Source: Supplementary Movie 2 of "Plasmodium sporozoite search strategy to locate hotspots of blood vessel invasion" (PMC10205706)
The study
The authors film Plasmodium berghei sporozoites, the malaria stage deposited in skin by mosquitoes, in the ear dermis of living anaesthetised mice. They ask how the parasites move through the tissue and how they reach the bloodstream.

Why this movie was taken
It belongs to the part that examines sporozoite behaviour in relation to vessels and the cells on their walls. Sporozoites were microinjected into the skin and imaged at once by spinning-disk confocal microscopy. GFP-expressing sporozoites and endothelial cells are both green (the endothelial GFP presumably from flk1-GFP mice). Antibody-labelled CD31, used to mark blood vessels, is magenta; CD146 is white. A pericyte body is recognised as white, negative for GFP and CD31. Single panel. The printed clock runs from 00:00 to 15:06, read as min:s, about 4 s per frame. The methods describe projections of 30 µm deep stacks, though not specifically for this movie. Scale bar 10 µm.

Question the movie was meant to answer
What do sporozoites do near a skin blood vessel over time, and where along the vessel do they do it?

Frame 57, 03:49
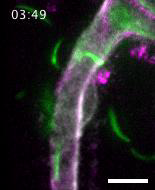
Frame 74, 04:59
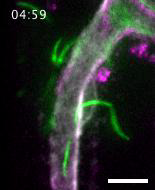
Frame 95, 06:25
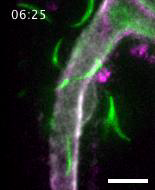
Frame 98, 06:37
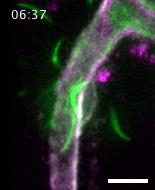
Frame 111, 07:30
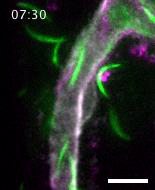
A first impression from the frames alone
Bright and faint crossings alternate, which may mean sporozoites wind around the vessel with one consistent handedness. Seen: some crossings are thick and bright (03:49, 05:36, 08:53, 11:12-12:22). Others are thin or faint lines joining brighter ends (04:42, 06:25, 10:19-10:43, more weakly 12:54). In several cases the bright crossings run from the opposite wall toward the pericyte shoulder and the faint ones run back. Inference: a body on the far face would look dimmer through the tube, while the sides would look bright because the body runs through depth there. Brightness could therefore report which face is crossed, and the order would fit full turns in one rotational sense. Known: sporozoites are chiral and glide in vitro with a preferred turning direction. A consistent winding sense in vivo would link that chirality to vessel circling. The transfer at 02:07 (faint while moving toward the shoulder) does not fit easily, and identities are uncertain.

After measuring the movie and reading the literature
Malaria parasites loop at vessels without fixed direction
Malaria parasites in mouse skin cross a small vessel in bright and faint passes, perhaps on its near and far sides, but in this movie bright passes run both ways and two parasites make opposite U-turns, so no constant winding direction is shown.

The test this idea most needs, assigning each pass to the near or far face in the unprojected stacks, cannot be done: only projections are available. What follows is seen in projection, and vessel face is inferred.

Sporozoites linger on this dermal vessel and loop across it beside a pericyte. The first reader proposed that brightness tells which face is being crossed and that the parasites wind in one constant sense.

Different brightness classes are real. Of 12 crossings, three were faint, one intermediate and eight bright. In the faint ones the middle of the body was 0.19-0.57 times as bright as its dimmer end, in the same frame; in bright ones it was at least as bright. Two fast crossings were bright, so speed alone does not dim the line. Passing over the far face is the simplest explanation, but a focus limit or a body squeezed through the wall could look similar. The evidence is uneven: the earliest faint pass barely exceeds its local control, and the control I added for the second was contaminated by a neighbouring body.

A constant sense is not shown. Frames 52-97 do fit about two turns in one rotation, if they show one parasite. Under the same rule, frames 31-50 read as the opposite rotation, though they rest on the weakest faint pass. Stronger evidence is that both continuous bright U-turns seen have opposite signs: a clockwise arc at 49-51 (151-169 degrees by frames 50-51) and an anticlockwise one at 189-192 (78-122 degrees), stable in sign across thresholds. Bright passes run both ways, five one way and three the other, with no demonstrable link to direction. In the authors' other movie, the one coloured parasite measured turns anticlockwise, clockwise and anticlockwise on screen; the sizes depend on sampling, the signs do not.

This does not disprove a chiral bias. The same chiral turn appears reversed on the opposite face, and helix handedness depends on axial travel as well as rotation. Neither the cause of the U-turns nor any population tendency was tested.

Circling around dermal vessels is known from Hopp and colleagues. The source paper describes it and draws loops at a pericyte in Fig 4i; Figs 1 and 3 and the supplements I read score no winding sense. Counterclockwise gliding on flat substrates and helical paths in gels are also known. What remains is a small, projection-limited observation of two-way looping in a few bodies. The proposed one-way winding is not supported.

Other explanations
1. Constant winding sense: about 7%. For: 52-97 and perhaps 131-178. Against: 31-50 order, 2 of 2 U-turns of opposite sign, 3 of 8 bright passes R->L.
2. Body squeezed or stretched through a wall gap or under the pericyte sheath: about 15%. For: blobs at both ends joined by a thin line near the pericyte. Against: dim and bright lines have similar sampled width (4-6 against 4-5 samples), but this is near the resolution limit, so the test is weak.
3. Focus limit or smear during stack acquisition as sole cause of dim lines: about 15%. For: uneven fading of a static parasite. Against: fading is slow and 2 fast passes are bright.
4. Identity swaps: likely at 96-98, 133-137 and 152; not within the two U-turns, where successive masks overlap.
5. A real chiral bias masked by changes of face and axial direction: not excluded, untestable in a projection.

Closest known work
PMC4594146 (Hopp 2015, opened) is nearest: sporozoites glide in circular paths around CD31 vessels, circle extensively, detach and return. Same looping; what is left as new is only the face-by-brightness reading and opposite U-turns in a few bodies.
PMC10205706 (source, opened): circular low motility around vessels and loops drawn in Fig 4i; no sense scored.
PMC12606807 (2025 review, opened): mostly counterclockwise on 2D substrates, helical in 3D gels, a left-handed helical motion mentioned; also a back-and-forth pendulum motion. Not vessel winding sense in the passages read.
PMC8033522 (opened): helical tracks in hydrogels, chiral architecture; no vessel.
PMC3116815 (opened): obstacles redirect sporozoites and reproduce in vivo-like paths; no vessel winding sense in the passages read.
PMC4116596 (Kudryashev 2012): not available; title only.

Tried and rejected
Brightness tied to direction: not shown (Fisher p=0.55; low power). Bleaching or drift as cause: slow only. Speed as sole cause: 2 fast bright passes. Width difference: none clear, weak test. Movie 1 brightness: overlay unusable. Projected turning as 3D handedness: ambiguous.
Corrections: my -125 deg for the second U-turn used one hand-set starting point that was not a measured endpoint and is withdrawn; measured endpoints alone give -58 deg and body arcs -78 to -122. Movie 1 turn sizes vary strongly with sampling (+56 to +163), so only their signs are kept. The local control for 70-72 was contaminated. Handedness searches mostly returned polymer chemistry, so absence from print is weakly tested.

